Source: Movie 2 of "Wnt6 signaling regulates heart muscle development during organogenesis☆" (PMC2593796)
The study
The authors test what the secreted signal Wnt6 does in Xenopus development, particularly in the heart. They lower Wnt6 with antisense morpholino oligonucleotides (MOs) designed to block its translation, raise it with mRNA or heat-shock transgenes, and examine morphology, behaviour and heart gene expression.

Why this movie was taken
It is part of the general description of MO-injected embryos. Several embryos injected with Wnt6 MO2, one of the Wnt6 MOs, are filmed together in a dish at stage 42 while a physical stimulus is given. Companion movies show embryos given a control MO or a second Wnt6 MO with a different target sequence. This is a single colour view in ordinary light on a dark background, with no fluorescent marker. A transparent tool enters the field; the paper does not say what it is. The MO dose for these embryos, frame interval and scale are not stated, and no clock is printed.

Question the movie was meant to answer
How do stage 42 embryos injected with Wnt6 MO2 behave when physically stimulated?

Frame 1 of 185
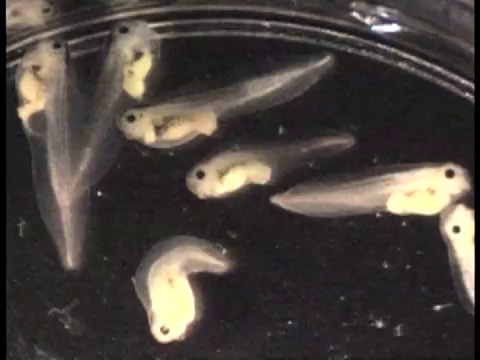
These stage 42 Xenopus tadpoles carry a complete touch-to-movement pathway, and the stimulus is about to test it. In normal tadpoles, Rohon-Beard neurons in the trunk and tail skin, and trigeminal neurons in the head, sense touch. They excite hindbrain and spinal interneurons, which drive motor neurons alternately on the two sides. Blocks of segmented muscle along the notochord then contract in turn, bending the body into a C or sending swimming waves down the finned tail. A healthy larva this age usually darts away when touched. A failure here could lie in sensing, central circuits, synapses or muscle, or reflect generally poor health, and behaviour alone will not separate these.

At the start, most of the tadpoles lie on their flanks with tails extended, a posture that resting tadpoles can also adopt. Development has gone far in these embryos: they have dark pigmented eyes, long finned tails and pale, yolk-rich guts, so any deficit would not come from a missing body axis. One tadpole is sharply curved through trunk and tail; a single frame cannot tell a fixed axial bend from a contraction in progress. No tool is in view yet, and heartbeat cannot be judged here.

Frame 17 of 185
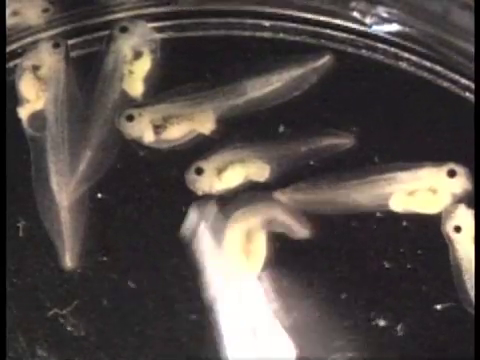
The curved tadpole now gets the stimulus, and its neuromuscular system gives no clear escape response. Its bend is unchanged before contact, then persists as the tool presses along the head and trunk and the body shifts with it toward its neighbours. This looks like passive displacement: no straightening, reversal of the bend or tail beat is evident, although a very brief twitch could be missed and the tool hides the head.

The steady curve makes a fixed axial bend more likely than a contraction in progress. The fin runs along the outer edge, so the bend appears partly belly-ward, whereas swimming muscle bends the body left and right. Abnormal growth of notochord, muscle or surrounding tissue could produce it, but its cause and any link to Wnt6 are unknown.

The other tadpoles hold their postures as the tool arrives. Most have not been touched, so their stillness does not yet test their touch response.

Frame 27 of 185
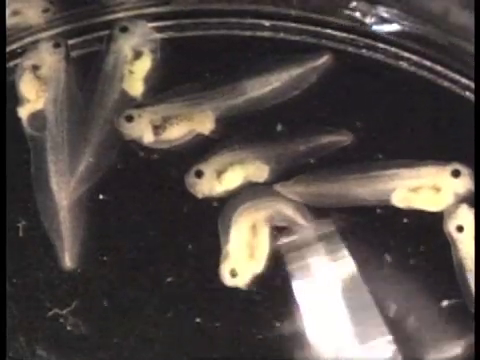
The curved tadpole still gives no visible motor response, even though the stimulus now reaches more of its body. The tool leaves the head, crosses the trunk and ends up inside the bend, beside or against the tail. Through all of this the trunk and tail keep nearly the same arc, with no beat, recoil or swim-off.

Pressure on the head can itself suppress swimming in young Xenopus tadpoles, through inhibitory hindbrain neurons, so stillness under the tool was ambiguous. With the head free again, that explanation weakens. Touch near the tail should recruit Rohon-Beard neurons, although how firmly the tool meets the skin is unclear.

The uncovered head has a pigmented eye, and the arc persists without the tool holding it, which supports a fixed bend. A stiff axis could limit swimming, but would not by itself explain the lack of even a twitch. The neighbours show at most slight shifts, consistent with passive nudging.

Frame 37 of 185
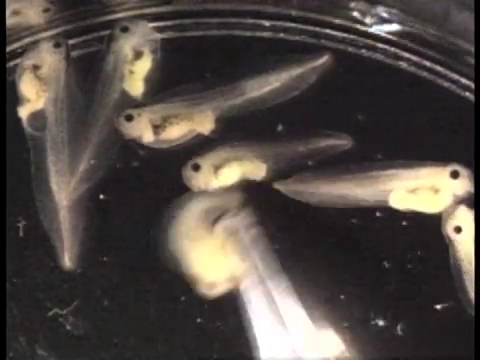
The curved tadpole keeps its bent shape during a pause in the stimulus, with no sign of delayed or sustained swimming. When the tool pulls clear, the whole tail is exposed, and trunk and tail hold the same arc unsupported. This is the strongest evidence yet for a fixed axial bend. In normal *Xenopus* tadpoles, a brief touch can trigger swimming that outlasts it, because hindbrain and spinal neurons keep re-exciting one another; no such self-sustained rhythm is visible here.

The tool then returns to the tail tip, where Rohon-Beard neurons should sense touch, and pushes harder. The tail and adjoining trunk shift first, while the head stays nearly in place, then the whole body is carried along, still curled. This order fits force passing through a stiff body, although blur could mask a small contraction.

The tadpole alongside is nudged slightly and gives no tail beat, but so weak a contact may not reach its sensory threshold.

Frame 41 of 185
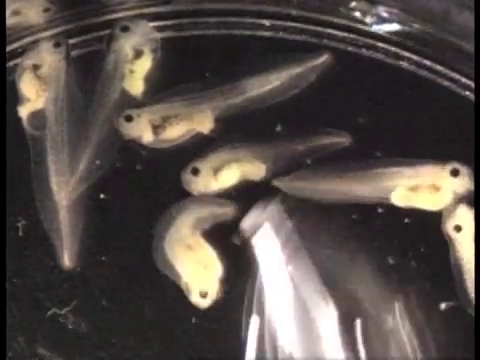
The curved tadpole again settles motionless once the push ends, so even this firmer stimulus to the tail triggers no visible escape. As the tool withdraws, head, trunk and tail come back into clear view in much the same arc. The body then stays essentially in place with no tail beat, although a twitch during the blurred contact could have been missed. Swimming in a normal tadpole would need rhythmic, alternating contraction of the left and right muscle blocks, and no such output is visible.

With the animal in full view, its tail looks short and its eye smaller and paler than its neighbours' eyes, though its tilt may contribute. This suggests broader abnormal development or poor health, so its immobility cannot be pinned on one step in the touch pathway, or on Wnt6 loss specifically.

The tool ends near the tail tip of a straighter neighbour, which stays still. Contact is not clear, so this animal's touch response remains untested.

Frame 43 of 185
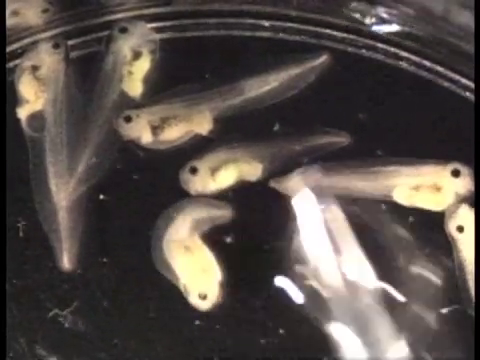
The stimulus moves to a straighter-bodied tadpole, whose neuromuscular system has so far produced no visible escape. The tool sweeps up to its tail and ends lying across it just short of the tip. The tail stays extended on both sides of the tool, with no C-bend or tail beat, and the head barely shifts.

This animal makes a more informative test than the curved one: its trunk and tail are straight, its fin is well formed and its eye is dark, so a fixed bend cannot explain stillness here. If the tool is pressing on the skin, Rohon-Beard endings in the tail should be excited. However, the transparent tool could be passing just above it, and the tail shows little deformation to confirm firm contact. Normal tadpoles usually respond within a fraction of a second, but with the frame interval unknown, a response could still follow.

The curved tadpole remains still, again without delayed swimming.

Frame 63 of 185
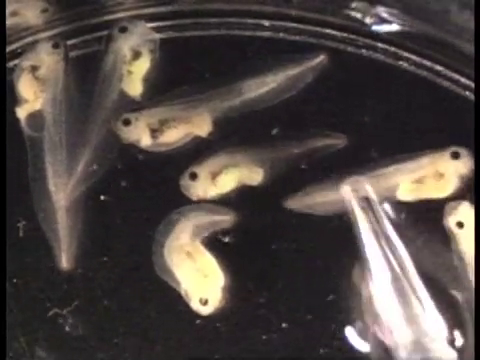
The straighter tadpole makes a small, abrupt head movement that the tool does not lead, so a weak motor response is possible here for the first time. The animal rests almost still with the tool across its tail. Its head then blurs and starts to move toward its back while the tool has not shifted, and by the next view the head and trunk are tilted but the tail is still nearly level, so the body is briefly bent where the tool lies. Rohon-Beard input may have driven one weak flexion; pressure on the tail levering the trunk up, or the body slipping under the tool, could look the same. The head travels less than a tenth of a body length and no tail beat follows.

Only afterwards does the tool move belly-ward and forward to the tail base. The tail then swings with it until trunk and tail line up again, which fits passive rotation and confirms contact. Normal larvae would usually flex and swim off. This animal does not, and because its axis is straight, a fixed bend cannot explain that. Faulty sensing, circuits, synapses or muscle, or poor health, all remain possible.

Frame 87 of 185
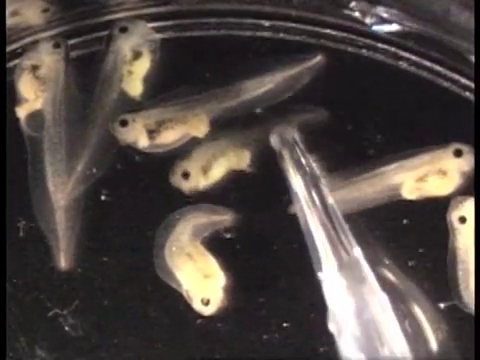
A third tadpole now receives direct stimulation and it too gives no visible escape. After lying on the straighter animal's tail a little longer, the tool moves to the tail of the tadpole nudged earlier, whose weak contact had left its response untested. Its tail and trunk swing toward its back while the head shifts only slightly, and the movement follows the tool gradually, with no recoil or beat. This fits pushing: the animal lies on its flank, and swimming muscle bends the body left and right, not backward. A small left-right contraction would run along our line of sight, however, and could be hidden, especially as the tail blurs, but sustained swimming should carry the animal away.

The straighter tadpole shows no delayed swimming, so its stillness was probably not just a brief pause under the tool. Repeated failure across body shapes favours a shared deficit, either in the touch pathway or in general health, but no unaffected tadpole is visible here for comparison.

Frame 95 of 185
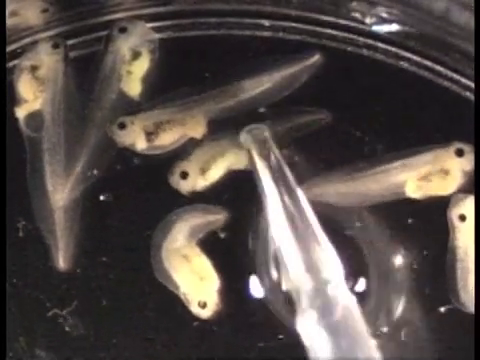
The third tadpole still gives no visible escape as the stimulus moves forward along its body. The tool shifts from the tail toward the tail base, just behind the gut, yet head and trunk stay almost in place and the tail remains extended, with no coiling or beat. Rohon-Beard neurons normally supply trunk as well as tail skin, so a merely insensitive patch of distal tail becomes a less likely explanation, provided the tool is touching here. The body deforms little, so contact is less certain than during the earlier push.

The straighter tadpole's tail tip disappears behind the tool while its head and trunk hardly move. The tool and the curved water surface around it probably hide and distort the tip, so this is not good evidence of a tail flick. Several animals, including untouched ones, shift very slightly without changing shape, which suggests water movement or refraction rather than muscle activity. No delayed swimming appears in any tadpole.

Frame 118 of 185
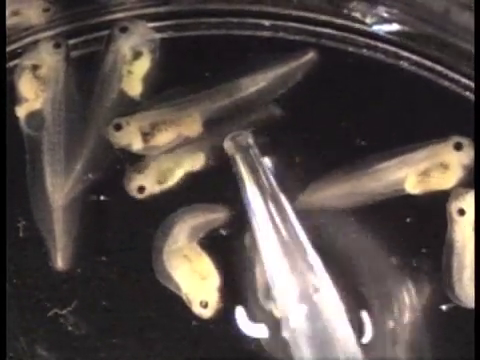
The third tadpole now flicks its tail while the tool hardly moves, so its touch pathway probably reaches muscle, though only briefly. The first flick follows tool contact at the tail base: head and tail blur, the body jumps headward, and the tail is next seen kinked steeply toward the back before it swings out straight again. After a rest, during which the tool is repositioned against it, the same sequence repeats: blur, headward jump, tail angled toward the back, then return. The second jump opens a clear gap behind the gut. Each jump covers about a tenth of a body length, and total travel is about a quarter.

Swimming muscle bends the body left and right, so a bend seen in this flank-lying animal suggests that it also rolled. One flexion without the alternating rhythm of swimming would look like this. The tail springing free as the slippery body slips from under the tool remains possible, but a floating speck beside the tail shifts far less than the body, so a broad current is unlikely.

No sustained swimming follows. The curved and straighter tadpoles show no escape.

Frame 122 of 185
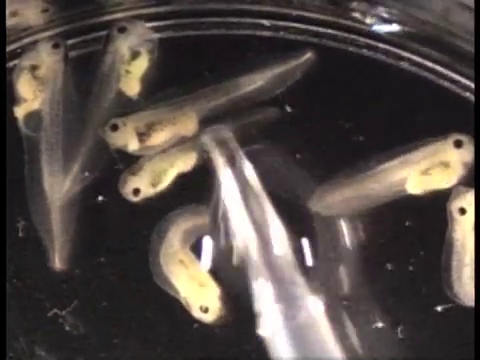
The third tadpole does not repeat its possible motor response: renewed contact at the tail base now yields only a small shift, which the tool can explain. The animal stays still until the tool closes the gap behind its gut, then moves slightly headward as the tool advances. The neighbour lying along its back shifts by a similar amount in the same direction, which fits a push passed between touching bodies or through the water better than muscle contraction. Its tail stays extended, with no beat or swim-off.

This does not rule out a weak burst earlier, since touch reflexes can fail from trial to trial or fade with repetition, but it adds no support for a reliable one. Sustained swimming has still not been triggered.

The curved tadpole keeps its arc and gives no escape as the tool passes nearby. Its tail tip, and that of the tadpole on the far side of the tool, are probably hidden by refraction at the water surface, so they do not indicate bending.

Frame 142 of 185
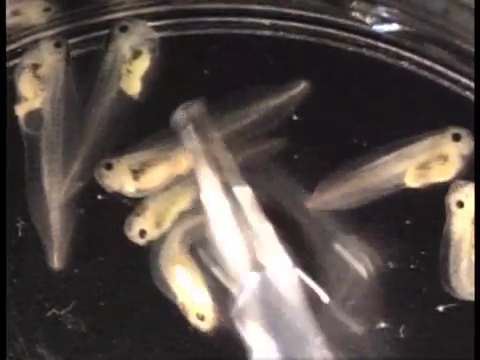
The tadpole lying along the third animal's back now has the tool across its tail base, and after a still period it and the third tadpole jump belly-ward together without escaping. Both blur at once, travel about a sixth of a body length by nearly equal amounts, and settle with spacing and extended postures kept. The touched animal's tail and head blur too, and its head comes back into focus after its tail.

The tool tip hardly moves in any view during the jump, so a drag by the tip is not what carries them. A nearby floating speck and the curved tadpole stay almost still at that moment, which argues against a broad current. One possibility is that Rohon-Beard input drove a brief flexion or roll of the touched animal, which shoved its neighbour along. A local puff of water from the tool or pressure from its shaft could do the same, and the parallel shift without any visible bend makes this a weaker case for muscle than the third tadpole's tail flicks.

The curved tadpole later shifts only slightly and keeps its arc as the third comes up against it. No sustained swimming follows in any animal.

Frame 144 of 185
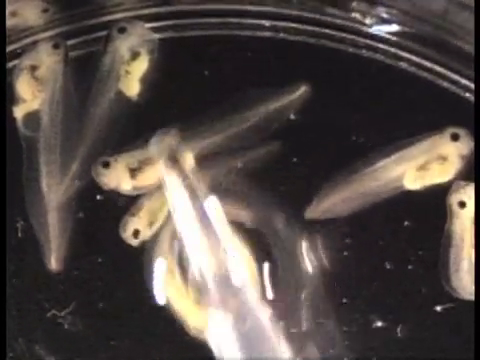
The tadpole lying along the third animal's back still makes no visible escape as the tool slides from its tail base onto the trunk over the yolk-rich gut. Its head shifts only slightly and its tail stays extended with the tip almost in place, so there is no C-bend, recoil or beat. Rohon-Beard endings also supply trunk skin, so firm contact here should excite the same swimming circuits, but the body barely deforms and contact pressure is unclear. Only a brief moment has passed, so a late response remains possible.

The third tadpole moves slightly headward with its posture unchanged as the tool's shaft sweeps the same way, which fits passive pushing better than muscle contraction. The curved tadpole's head holds its place until the shaft covers it, so its disappearance is not movement. The visible part of its trunk keeps its arc, but a small head or tail response could be hidden.

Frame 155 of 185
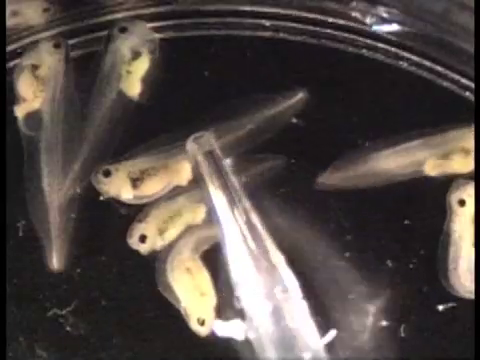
The tadpole lying along the third animal's back gives no delayed escape, although the tool has crossed its trunk and returned to the tail base. As its gut is uncovered, head and tail tip stay almost in place and the body remains extended, with no coil or beat. The late response I left open after the trunk contact has therefore not appeared. The curved tadpole's head also comes back into view with the same arc, confirming that it had been hidden rather than moved.

The tadpole on the far side of the tool does move: it drifts gradually headward while its tail swings toward its back. Its trunk and tail stay straight throughout, so this looks more like whole-body drift than muscle-driven swimming. Water pushed by the tool or pull at the disturbed water surface is the likely cause. *Xenopus* tadpoles of about this age can still carry beating skin cilia, which might contribute, but they cannot be resolved here. A hidden weak beat also remains possible.

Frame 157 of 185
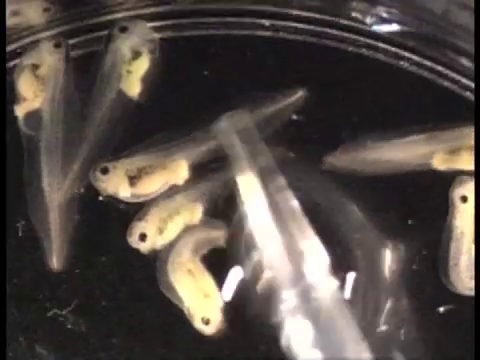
The tadpole lying along the third animal's back still gives no visible escape as the tool slides tailward from its tail base to mid-tail. This is another patch of skin that Rohon-Beard endings normally supply, yet its head shifts only slightly and the tail stays extended, with its tip almost in place. So little deformation leaves contact uncertain: the tool may be lifting off or skimming the fin, making this a weak test of touch. A very brief twitch could also be missed.

The tadpole on the far side of the tool keeps drifting headward, its tail swinging further toward its back while trunk and tail stay straight. Its untouched neighbour shifts slightly too, which favours moving water or surface pull over muscle contraction.

The curved tadpole's head edges toward the moving shaft, and more of its tail becomes visible in the same arc. This is probably passive drag, with no sign of a beat or uncoiling.

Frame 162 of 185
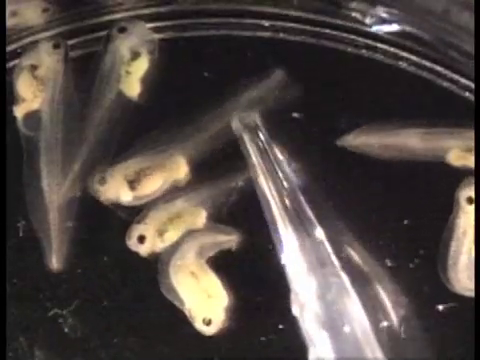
The tadpole lying along the third animal's back may now be producing a brief motor burst of its own. It lies still with the tool at mid-tail, then its head and tail abruptly blur together and the tail tip ends about a tenth of a body length away, toward its back and headward, while the head tips belly-ward. The tool moves far less than the tail tip, and the touching neighbour stays sharp and nearly still, so general water flow is an unlikely cause. Blurring at both ends with the gut nearly in place fits a rapid left-right flexion seen from the side, as if Rohon-Beard input had reached motor neurons and trunk muscle. As with the third tadpole's tail flicks, the movement starts while the tool is almost at rest.

The tool slipping off and releasing the tail could also jerk or roll the body, and one moment cannot show alternating beats. If active, this animal's touch pathway works at least partly, with a high threshold or unreliable output.

The curved tadpole keeps its trunk arc as its short tail is uncovered; the far tadpole continues its straight-bodied drift.

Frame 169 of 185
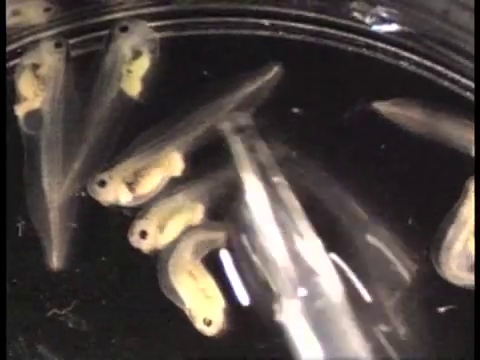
The tadpole lying along the third animal's back does not turn its possible motor burst into swimming. The blur at its head and tail lasts only a moment; the body is then sharp, extended and almost stationary, with the tool still across its mid-tail and no second beat. If that jerk was active, Rohon-Beard input probably reached motor neurons and muscle briefly but failed to set off the self-sustaining, alternating rhythm of the hindbrain and cord. In models of the tadpole circuit, one side can fire briefly without starting swimming, probably giving a simple flexion, though this is rare in experiments on normal animals (PMC8699619). A one-off jolt followed by rest fits a slip of the tool equally well. When the shaft shifts again, the tail hardly moves, so contact pressure is uncertain.

The tadpole on the far side of the tool drifts headward faster, its tail swinging further toward its back with no beat. Its neighbour turns as well, its head leaving the field. Both speed up as the shaft disturbs the water, which strengthens the case for passive transport. The curved tadpole keeps its arc; its tail tip is probably only hidden.

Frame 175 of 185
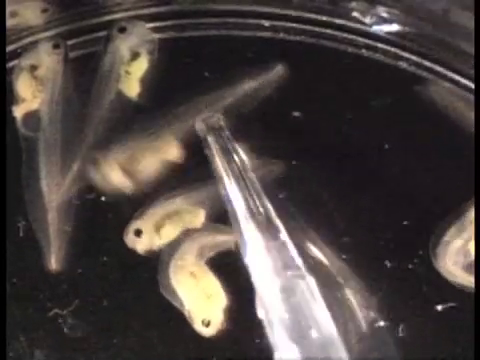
The tadpole lying along the third animal's back probably makes a second brief motor burst, strengthening the case that its touch pathway is at least partly working. It stays sharp and nearly still while the tool is repositioned on its tail. Then its head and gut abruptly blur and the eye is smeared out, while the tail near the tool and its tip blur far less. The tool shifts only slightly at that moment and the third and curved tadpoles beside it stay sharp, so water flow is an unlikely cause. A quick trunk flexion about a tail held by the tool would look like this. A passive roll as the tool presses or slips remains possible, and no alternating beats can be seen yet.

The far tadpole's tail slides away faster just as the disturbed water around the shaft changes shape, again fitting passive transport. The curved tadpole keeps its arc as more of its tail is uncovered.

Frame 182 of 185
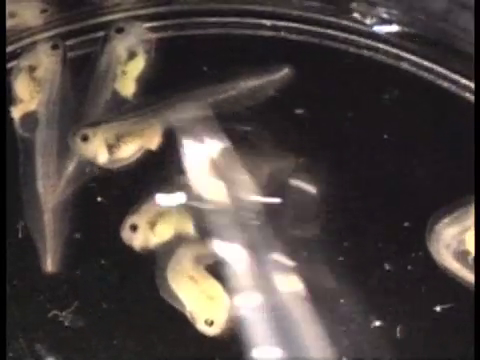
The tadpole lying along the third animal's back settles without swimming, so its possible second burst also fails to become an escape. Its head is carried toward its back by almost a fifth of a body length from where it lay before the blur, comes back into focus within a few views, and stays there; the tail tip has moved much less, so the trunk has turned about the part of the tail under the tool. The tool itself moves little while this happens. A single weak flexion that ends without alternation would look like this. The passive alternative is that pressure on the tail tipped the trunk up out of focus and let it sink back in a new place. No rhythmic beating is visible either way.

The curved tadpole keeps its arc when its short tail is briefly uncovered, again fitting a fixed bend. The far tadpole's tail slides out of view, continuing its drift. The tool then swings forward toward the tail base of the same animal. No other tadpole visibly swims, although the disturbed water surface hides parts of the third and curved animals.

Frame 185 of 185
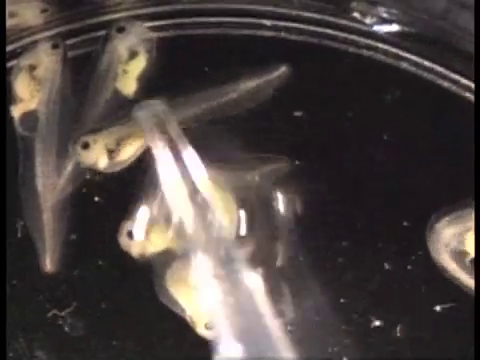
The tadpole lying along the third animal's back still makes no visible escape as the movie ends, even with renewed stimulation. The tool slides forward from the tail base over the rear of the gut. The head tips slightly belly-ward while the extended tail stays nearly in place, with no C-bend, beat or recoil, so a small passive tilt is the likeliest reading. A response after the last frame cannot be excluded.

The third tadpole's tail reappears extended beyond the shaft, and the curved tadpole's visible trunk keeps its arc.

Across the movie, no touched animal converts stimulation into sustained swimming, although several brief jerks begin while the tool is almost still. The touch pathway therefore appears weakly responsive in these Wnt6 MO2-injected tadpoles, perhaps able to start a flexion but not the swimming rhythm. The fault could be sensory, central, synaptic, muscular or general ill health. In the companion movies, control-MO tadpoles touched the same way swim off, while tadpoles with the second MO do not visibly swim. That agreement makes an off-target effect of one MO less likely, but rescue is still needed to attribute it to Wnt6 loss.

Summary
In normal *Xenopus* tadpoles, touch excites sensory neurons in the skin. These drive hindbrain and spinal circuits whose left-right output makes segmented muscle bend the body or swim. No frame interval is given, so times are frame numbers; every sixth frame repeats the one before. At frame 1 most Wnt6 MO2-injected tadpoles lie still and extended, and one is sharply bent. From about frames 13 to 40 the bent animal is pushed on head, trunk and tail; it is displaced but keeps its arc. From frames 43 to 75 a straight tadpole is touched: its head jerks at frames 55–57 before the tool moves, then it is levered around without escaping. A third animal is touched from about frames 76 to 122. It twice jumps headward with its tail kinked toward its back and then returning (frames 100–103 and 115–118). A fourth animal is touched from about frame 126. It and the third jump together at frames 136–138, and it jerks alone near frames 162 and 175, then settles. The straight tadpole later drifts out of view, probably passively.

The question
When touched or pushed, these embryos never escape or sustain swimming; they are moved passively or give at most brief jerks. The movie answers the behavioural question partly, leaning clearly. The control-MO movie supplies the comparison: under the same tool, at least four tadpoles swim away, two of them out of view within about ten frames of starting to move. In the second-MO movie none visibly swims off. The jerks begin while the tool is nearly still, and the third animal's tail visibly bends and returns, so these embryos should not be called completely unresponsive. Slipping under the tool or a local puff of water remains possible. Contact force is sometimes uncertain, the tool hides parts of animals, and the tadpoles at the dish edge are not tested. The movie cannot locate the fault; two MOs agreeing supports a Wnt6 effect, but a rescue is needed.

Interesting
1. Body axis shape varies among siblings. One tadpole holds a fixed arc, and an animal at the field edge turns to show a similarly arched body with the fin along its outer curve (frames 169–185), though only partly in view. This could reflect dose differences, toxicity or a notochord or muscle defect. I am confident of the first bend, fairly confident of the second, not of the cause. Test with dose series, lineage tracer, notochord and muscle staining, and rescue.

2. The leftmost tadpole keeps a clear, rounded space behind its gut throughout. A tadpole in the second-MO movie has a very similar one and another there has a large clear swelling beside the gut, whereas I saw neither in the control movie. This makes normal anatomy less likely and fluid build-up from poor heart or kidney function, or a blocked hindgut, more likely. In *Xenopus*, Wnt6 from the epidermis patterns the nearby heart mesoderm (PMC9363125). Confidence is moderate that it is abnormal, low on the cause. Test by counting it in all groups, heartbeat recording and pronephric staining.

3. The jerks in the straight, third and fourth animals are single and never become rhythmic. This could mean that touch reaches muscle but fails to start the self-sustaining swimming rhythm, or that muscle is weak, or that the bodies simply slip. Confidence is low to moderate. Test with high-speed video from above and from the side using a fine hair, and with motor nerve recordings during skin stimulation compared with control siblings.

